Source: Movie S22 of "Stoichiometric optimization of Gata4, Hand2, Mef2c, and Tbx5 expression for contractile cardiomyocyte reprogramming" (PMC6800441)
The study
The authors transduce mouse embryonic fibroblasts with retroviruses carrying the cardiac transcription factors Gata4 (G), Hand2 (H), Mef2c (M) and Tbx5 (T). The genes are linked by 2A peptides in one vector, and their order is varied to change the relative protein levels. The authors then test how this affects conversion towards induced cardiomyocyte-like cells.

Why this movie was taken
It is one of four live recordings (S19-S22) made to relate sarcomere organisation to cell behaviour. By file order and legend, this one shows fibroblasts from Titin-eGFP reporter knock-in mice transduced with the M-G-H-T vector, at day 18 after transduction, in medium with Tgf-β inhibitors. Green is Titin-eGFP, which labels the M-band of sarcomeres. Single panel, 40X objective, epifluorescence microscope. No clock or scale bar is seen in the frames supplied; frame interval and scale are not stated. Only about 96 of the 357 frames are distinct, so many are repeats.

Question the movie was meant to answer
Do the Titin-eGFP-labelled structures change over time and, if so, where, how and with what timing?

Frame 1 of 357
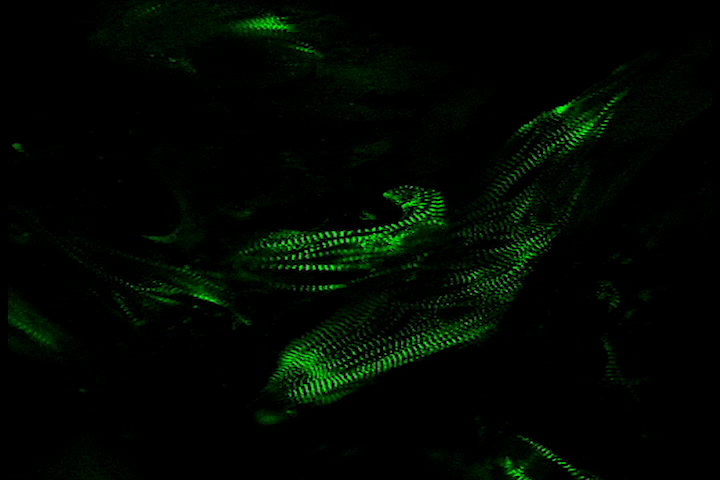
These mouse embryonic fibroblasts, 18 days after receiving Mef2c, Gata4, Hand2 and Tbx5, are being pushed towards a cardiomyocyte-like state, and some have built the heart's contractile machinery. In a sarcomere, myosin thick filaments pull actin thin filaments inwards from the Z-discs, while titin spans each half from Z-disc to M-band. Titin-eGFP marks the M-bands here, so each stripe is the centre of one sarcomere and the gap between stripes is roughly one sarcomere length. In beating cardiomyocytes, a calcium rise frees actin for myosin, stripes draw together, and they separate again as calcium is removed. The movie asks whether these assemblies do that.

Assembly is already advanced but uneven. The largest cell is packed with long myofibrils running mostly along its axis, with stripes partly in register across neighbouring fibrils. Beside it, a few separate myofibrils run in parallel, then bend sharply at one end without losing their striations, among patches of less ordered titin. Other cells hold only short or sparse striated strands, or hazy signal that may be unassembled titin or simply out of focus. This spread probably reflects differing reprogramming progress. One frame cannot show whether any of them contracts; order alone does not prove excitation or calcium cycling.

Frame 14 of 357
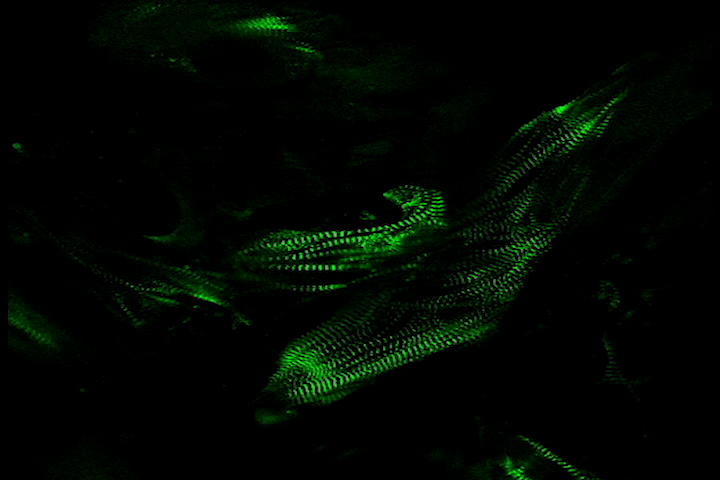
The largest cell is already contracting, but only in small patches. M-bands in its middle are out of place in frame 1, with some gaps about 10% shorter and others up to 30% longer than usual there, and are mostly back in regular order by frame 7. By then stripes at the base of the arm leading to its far tip have shifted by almost half a stripe spacing: some gaps are about 20% shorter and neighbouring ones about 20% longer. By frame 14 the lower end has shifted too. The arm's overall length changes by less than 2%, and both ends of the cell hold their place.

Shortening in some sarcomeres paired with lengthening in others of the same fibril is what myosin pulling against fixed ends would produce. Calcium probably switches the patches on, but it is not shown. Striated strands in more distant cells stay in place, which argues against focus or stage movement. Each recorded picture is held for about six frames, so this stretch contains only three moments.

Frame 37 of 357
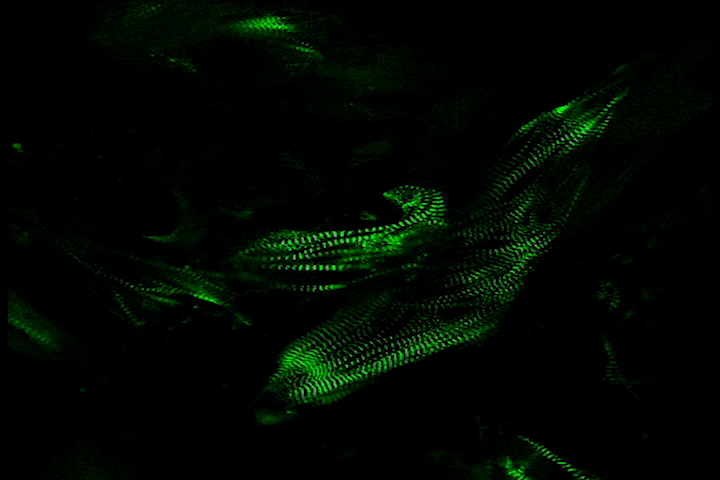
Local contraction moves from patch to patch in the largest cell. At frame 20 the M-bands in its middle are strongly disturbed: some gaps are about a third shorter and others nearly half longer than usual, while the tracked fibril as a whole keeps its length within 1%. At frame 26 a weaker version remains, and by frame 31 that patch has settled. The lower bundle shifts at frame 20 and again at frame 31 nearer the cell's lower end; by frame 37 the displaced stretch lies further along the bundle.

The reversal without any gain or loss of stripes means that these are movements of existing sarcomeres, and no assembly or breakdown is seen. Sarcomeres in series share one tension, so those that pull harder shorten and stretch weaker or less active neighbours, and little shortening reaches the cell's ends. The bent myofibrils beside this cell move too: at frame 26 stripes of the upper fibril shift slightly at the end away from its bend, while the bend stays fixed. Distant strands show no clear movement.

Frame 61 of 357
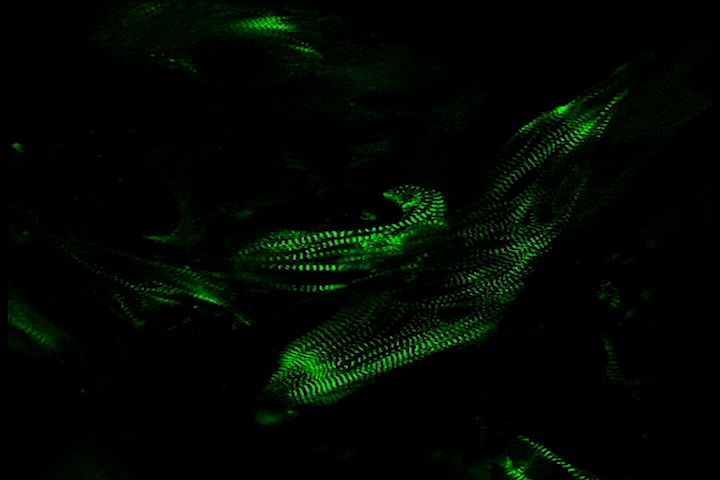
Contraction in the largest cell passes from the lower bundle to the arm while its middle is nearly at rest. At frames 37 and 44 the M-bands along the lower bundle are displaced in a similar pattern, so this patch stays active or is re-activated across two recorded moments. At frame 50 gaps in the arm shorten by up to 15% or lengthen by up to 19%; at frame 56 the changes there reach about 25% both ways, over a stretch nearer the cell's middle. By frame 61 the arm stripes are back in place and the lower bundle is disturbed again.

The arm's total length changes by less than 1%, so its sarcomeres are working against each other and against firm ends. The bent myofibrils also move: a few stripes of one fibril shift at frame 37 and of the upper fibril at frame 50, each returning by the next recorded moment. Different fibrils of that cell move at different moments, which suggests that it contracts in its own right and is not simply being tugged.

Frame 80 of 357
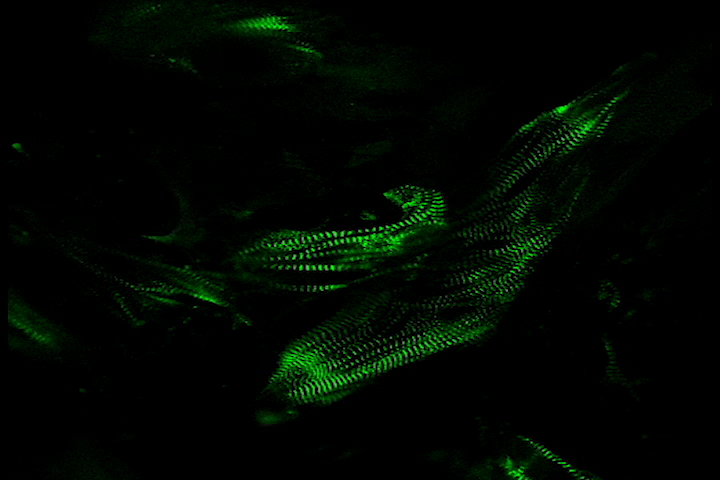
The lower bundle of the largest cell relaxes while the arm contracts. M-bands along the bundle are displaced at frames 61 and 67 and are nearly back in place by frame 74, apart from a shift near the lower end. At frame 74 gaps in the arm shorten by up to 14% or lengthen by up to 20%, in almost the same pattern as at frame 50; at frame 80 the disturbed stretch lies at the arm's base, much as at frame 14. A repeated pattern is hard to explain by noise or focus. It suggests that certain sarcomeres along a fibril are regularly the ones that give way or pull.

The brief streaks across the M-bands at frame 73 are two recorded positions interleaved in one picture, so they mark where stripes differ between frames 72 and 74. In the bent cell, the straight fibril below the upper one changes its gaps by about 15% in both directions at frame 80, while its bend stays fixed. Striated strands in other cells remain still.

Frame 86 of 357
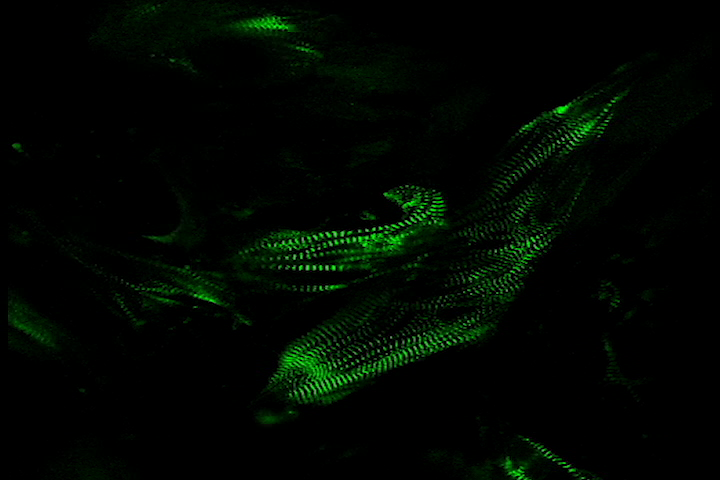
Activity in the largest cell switches from the base of the arm to the middle. The arm's displaced M-bands are back in place by frame 86, while gaps between M-bands in the middle now shorten by up to 14% or lengthen by up to 16%. The pattern in the middle resembles the weaker one seen at frame 26. The lower bundle stays near its resting arrangement at both moments, and the cell's ends do not move.

One patch relaxing as another contracts means that this cell is not activated as a unit at this moment. Local calcium release, or a front of activation passing along the cell between recorded moments, could each do this, and neither is visible. The straight fibril in the bent cell also returns to even spacing, so its twitch was as brief as those in its neighbour. Striated strands in the other cells are unchanged.

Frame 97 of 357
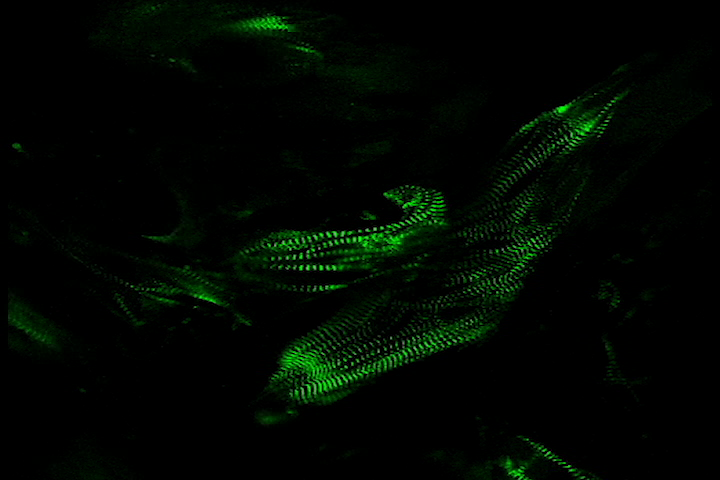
The middle of the largest cell relaxes and other patches contract in turn. M-bands in the middle are back in their usual places by frame 91, when stripes along the lower bundle and on the side facing the bent myofibrils are displaced. At frame 97 the active patches have changed again: the lower end, the inner part of the middle, and the arm close to its far tip, where gaps change by about 10% in both directions. The far tip itself and the foot at the lower end hold their place.

The middle has now been disturbed and restored more than once, with every stripe still present, so its sarcomeres tolerate these length changes. Titin, anchored at both Z-disc and M-band, probably helps to pull them back to length and to keep the thick filaments centred. The bent myofibrils move only slightly at frame 97, and striated strands in distant cells stay clear and still.

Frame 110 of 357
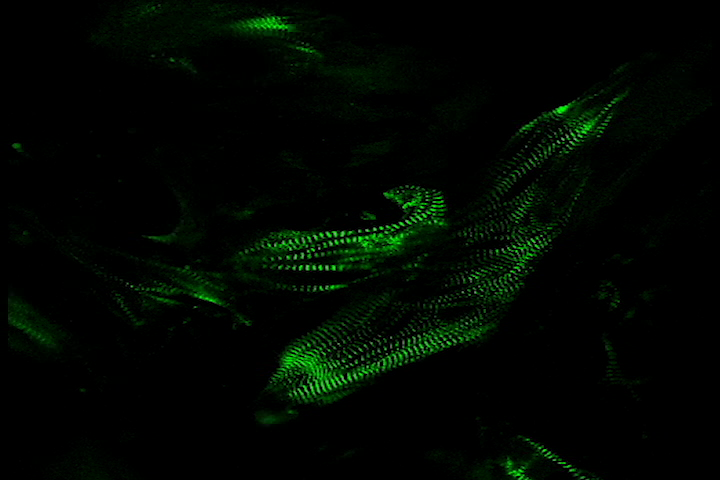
The largest cell contracts in several places, one after another. At frame 97 the lower end, the inner middle and the arm near its tip are displaced. By frame 104 those have largely settled and M-bands further out in the middle and at the arm's base are out of place, with one gap about 23% shorter. By frame 110 the middle is at rest and the arm's base carries the main disturbance, with gaps up to a third shorter and about 20% longer. The arm's total length does not measurably change.

The streaked M-bands at frame 103 are the positions before and after this change interleaved in one picture. They show where sarcomeres moved, but not how long the movement lasted. The upper bent fibril also changes some gaps by about 15% in both directions at frame 104 and then recovers. Since strands in distant cells stay clear in the same picture, the streaks report real local movement and not a shift of the dish.

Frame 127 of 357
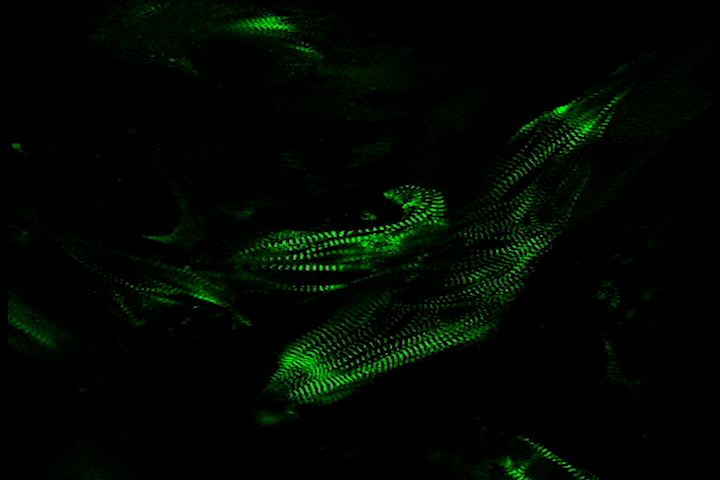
The arm and the lower part of the largest cell keep twitching while its middle rests. At frame 116 gaps in the arm shorten by up to 22% or lengthen by up to 27%, and stripes in the lower part, on the side facing the bent myofibrils, are displaced. At frame 121 the arm is back in order but the lower part is not. At frame 127 the arm is disturbed again, more weakly. Through the last three of these moments the M-bands of the middle keep their resting positions closely, which shows that the method of imaging leaves quiet sarcomeres undisturbed.

Neighbouring fibrils slip out of register during each twitch and return afterwards. In striated muscle, desmin ties the contractile apparatus together and a desmin mutation disrupts lateral alignment (PMC5431221); those ties may be incomplete here. The bent cell twitches as well: its straight fibril at frame 121, in much the same way as at frame 80, and its upper fibril at frame 127.

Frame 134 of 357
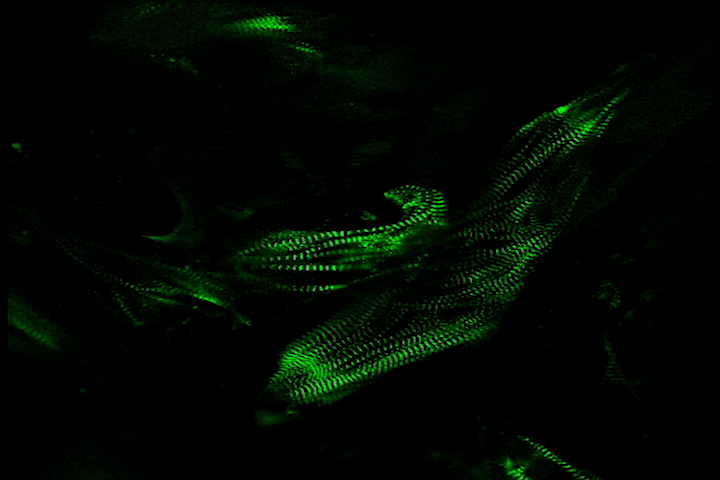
Both neighbouring cells twitch between these two recorded moments. In the largest cell the disturbance in the arm moves from its mid-stretch at frame 127 to its base at frame 134, and M-bands on the side of the lower part facing the bent myofibrils are newly displaced. The middle stays in its resting arrangement. In the bent cell, the upper fibril is disturbed at one stretch at frame 127 and at an adjoining one, further towards its bend, at frame 134, where one gap is about a quarter longer and another about 12% shorter.

The parallel streaks at frame 133 are these two positions interleaved in one picture, so they mark displaced sarcomeres and not M-bands breaking up. A shift from one stretch to the next could be a wave of activation travelling along a fibril or two separate local events; two moments cannot tell. The cells' ends hold, so the force is balanced within each fibril and by its attachments.

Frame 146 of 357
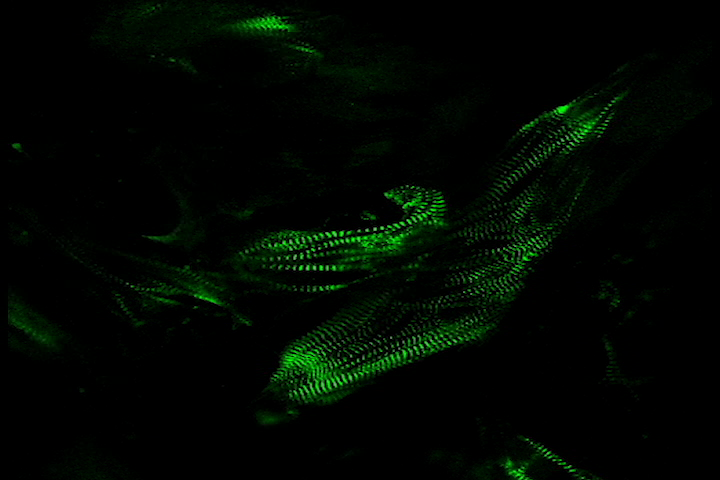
The middle of the largest cell contracts strongly after several quiet moments. At frame 140 the lower end is the most disturbed part, with a smaller shift in the inner middle. By frame 146 M-bands near the margin facing away from the bent myofibrils are jagged and joined, with gaps up to 18% shorter and one more than half longer than at rest, and the lower bundle is displaced too. The arm has settled and both ends of the cell hold their place.

A single gap stretched this far while its neighbours shorten suggests a sarcomere that yielded under load. In human stem-cell-derived cardiomyocytes on stiff substrates, sarcomeres likewise compete in a tug-of-war, with brief overextensions, while the whole cell shortens less (PMC13574337). A firm culture dish may impose the same conflict here. The bent cell's fibrils also twitch: one at frame 140 and the upper one, towards its bend, at frame 146.

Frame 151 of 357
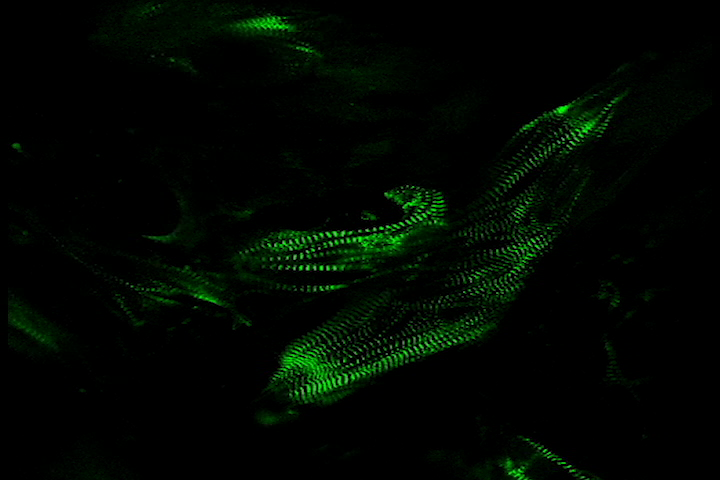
The middle of the largest cell relaxes as its arm contracts. M-bands in the middle, jagged at frame 146, are back in their usual places at frame 151, while those in the arm nearer the middle have shifted by almost half a stripe spacing. The lower bundle has mostly recovered, though stripes near the lower end are still displaced and run as wavier lines across neighbouring fibrils. Both tips stay in place.

The strongest stretch so far in the middle has therefore reversed by the next recorded moment, which fits contraction and relaxation and not a lasting slip between fibrils. Activity appearing in the arm as the middle settles could mean that activation spread along the cell, or that the arm fired on its own. The upper bent fibril is back in even spacing as well. Distant strands remain still, so a change of focus is an unlikely cause.

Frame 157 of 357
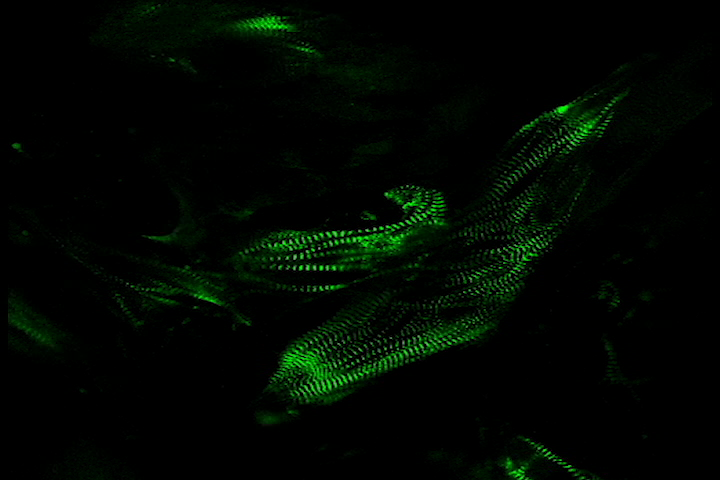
The arm relaxes and the middle of the largest cell contracts again. M-bands in the arm are back in place by frame 157. Those in the middle, near the margin facing away from the bent myofibrils, are jagged and joined once more, with gaps up to about 20% shorter and one almost half longer, in nearly the same pattern as at frame 146. Stripes in the lower part, on the side facing the bent myofibrils, are displaced too. The cell's ends hold their place.

The same sarcomeres have now stretched, recovered and stretched again within three recorded moments. This repeat argues for brief contractions acting on a fibril with fixed weak points, such as sarcomeres that bear load poorly or sit where fibrils change direction. It argues against a lasting shift, which would not have reversed at frame 151. The bent myofibrils keep even spacing at both moments, so the largest cell's contraction is not visibly pulling on them.

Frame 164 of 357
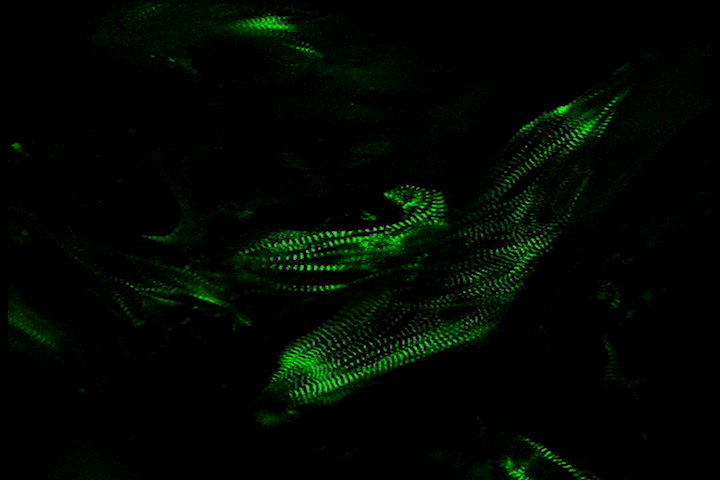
The middle of the largest cell relaxes and the base of its arm contracts. By frame 164 M-bands in the middle lie in their resting places and the lower part facing the bent myofibrils has largely recovered. The arm's base is now displaced, in almost the same pattern as at frame 80. The middle and the arm have alternated over the last four recorded moments, as if tension or activation passed between them, although a sampling interval close to the twitch period could give the same impression.

The parallel streaks at frame 163 are the positions at frames 162 and 164 interleaved in one picture. They confirm movement through much of the cell but carry no timing of their own. In the bent cell the straight fibril changes its gaps by about 15% both ways at frame 164, as it did at frames 80 and 121, while the bend keeps its curve. Strands in distant cells stay clear.

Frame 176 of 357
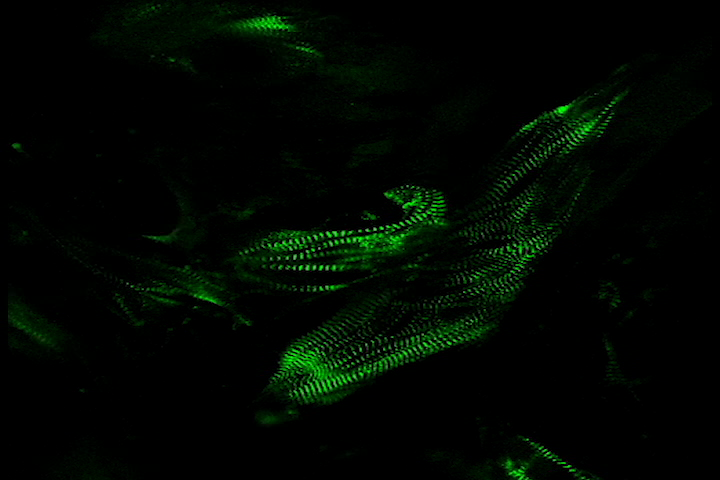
The largest cell passes through a fairly quiet moment and then contracts in its middle again. At frame 170 the base of the arm has recovered, the middle and the lower bundle lie close to their resting arrangement, and only a mild disturbance remains further along the arm. By frame 176 M-bands in the middle, near the margin facing away from the bent myofibrils, are jagged and joined, with gaps up to 13% shorter and one about a quarter longer. Stripes along the lower bundle are displaced too, while the arm is at rest.

This is the third recent disturbance of that middle patch, after frames 146 and 157, with recovery between each. Its gaps move in a related but not identical way, so neither fixed weak sarcomeres nor chance alone seems to decide which ones yield. The bent myofibrils keep even spacing at frame 176 and the largest cell's ends hold, so there is local contraction but still no shortening of the whole cell.

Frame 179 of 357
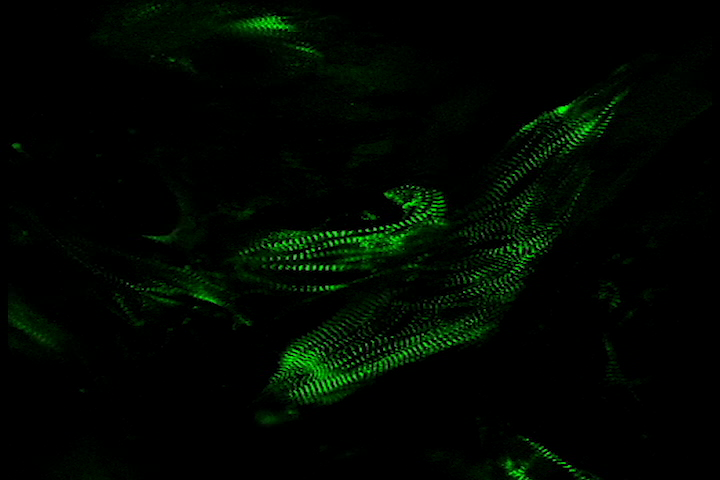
Nothing new happens in these frames: they hold one recorded moment, with the middle and lower bundle of the largest cell still in the contracted arrangement of frame 176. The jagged M-bands near the margin facing away from the bent myofibrils, the displaced stripes of the lower bundle and the evenly spaced bent myofibrils are therefore a single snapshot.

This stillness says nothing about how long the contraction lasts. Earlier disturbances of the same middle patch had reversed by the next recorded moment or the one after, so a sustained contraction or a lasting slip between fibrils is not the simplest reading here, although no relaxation is shown within this interval.

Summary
Titin-eGFP marks the M-bands at sarcomere centres, so changes in the gaps between stripes report sarcomeres shortening or being stretched. By day 18, these transduced fibroblasts differ in assembly: the largest cell is packed with myofibrils partly in register, its neighbour has a few sharply bent ones, and others have sparse strands. This architecture persists, with no assembly or breakdown.

The largest cell contracts repeatedly, but in patches. In its lower bundle, middle and arm, M-bands shift by up to about half a stripe spacing and return. Some gaps shorten by roughly 10-30% while others in the same fibril lengthen by 15-50%, yet tracked fibrils in the arm and middle keep their length within about 2% and the cell's ends hold. The bent neighbour twitches too, usually with gap changes of about 15%, in different fibrils at different moments. Distant strands show no clear movement. Sarcomeres pulling against each other and against firm attachments would explain this; calcium was not imaged.

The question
Yes. The Titin-eGFP structures move reversibly, mainly in the largest cell. Its middle is displaced at frames 1, 20, 86, 146, 157 and 176 and lies near rest at frames 91, 151 and 164-170; its arm is displaced at frames 7-14, 50-56, 74-80, 110-116, 151 and 164; its lower bundle at frames 20, 37-44, 56-67 and 176, among others. The bent cell's clearest twitches are at frames 80, 121, 134 and 164. Each displacement lasts one or two recorded moments. No whole-cell beat, common rhythm or consistent direction of spread is seen. The file holds only 30 recorded moments, each kept for about six frames, and frames 180-357 repeat the first run. Streaked frames (13, 43, 73, 103, 133, 163) are two successive moments interleaved. The true interval is unknown, so rates and the duration of a twitch cannot be given, and twitches between moments would be missed.

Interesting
First, sarcomeres in one fibril shorten and stretch at the same time while its length barely changes. In human stem-cell-derived cardiomyocytes, stiff substrates produce a similar tug-of-war with brief overextensions (PMC13574337). Here, confidence in the length changes is high and in the cause moderate. Plating on soft gels, or blocking myosin, with fast imaging should reveal more even shortening in the first case and stillness in the second.

Second, some patches repeat almost the same pattern: the middle at frames 146 and 157, and the arm at 50 and 74 and at 14, 80 and 164. Timing looks irregular but the places recur, so some sarcomeres may be lasting weak or strong points. Calcium imaging alongside Titin-eGFP would show whether release sites or mechanical differences set them. Three twitches of one bent fibril (80, 121, 164) are evenly spaced, which could be a local rhythm or chance.

Third, the neighbour's myofibrils keep regular stripes around a sharp bend that stays fixed while straight stretches twitch. The fibrils may follow a curved actin template or be anchored around an obstacle. Staining actin, α-actinin and adhesions, then cutting a fibril with a laser, would show what holds the curve. Stripes in the largest cell are about 5-20% closer than in the neighbour's straight fibrils; higher tension or tilt could explain that, and three-dimensional measurements before and after myosin inhibition would separate them.

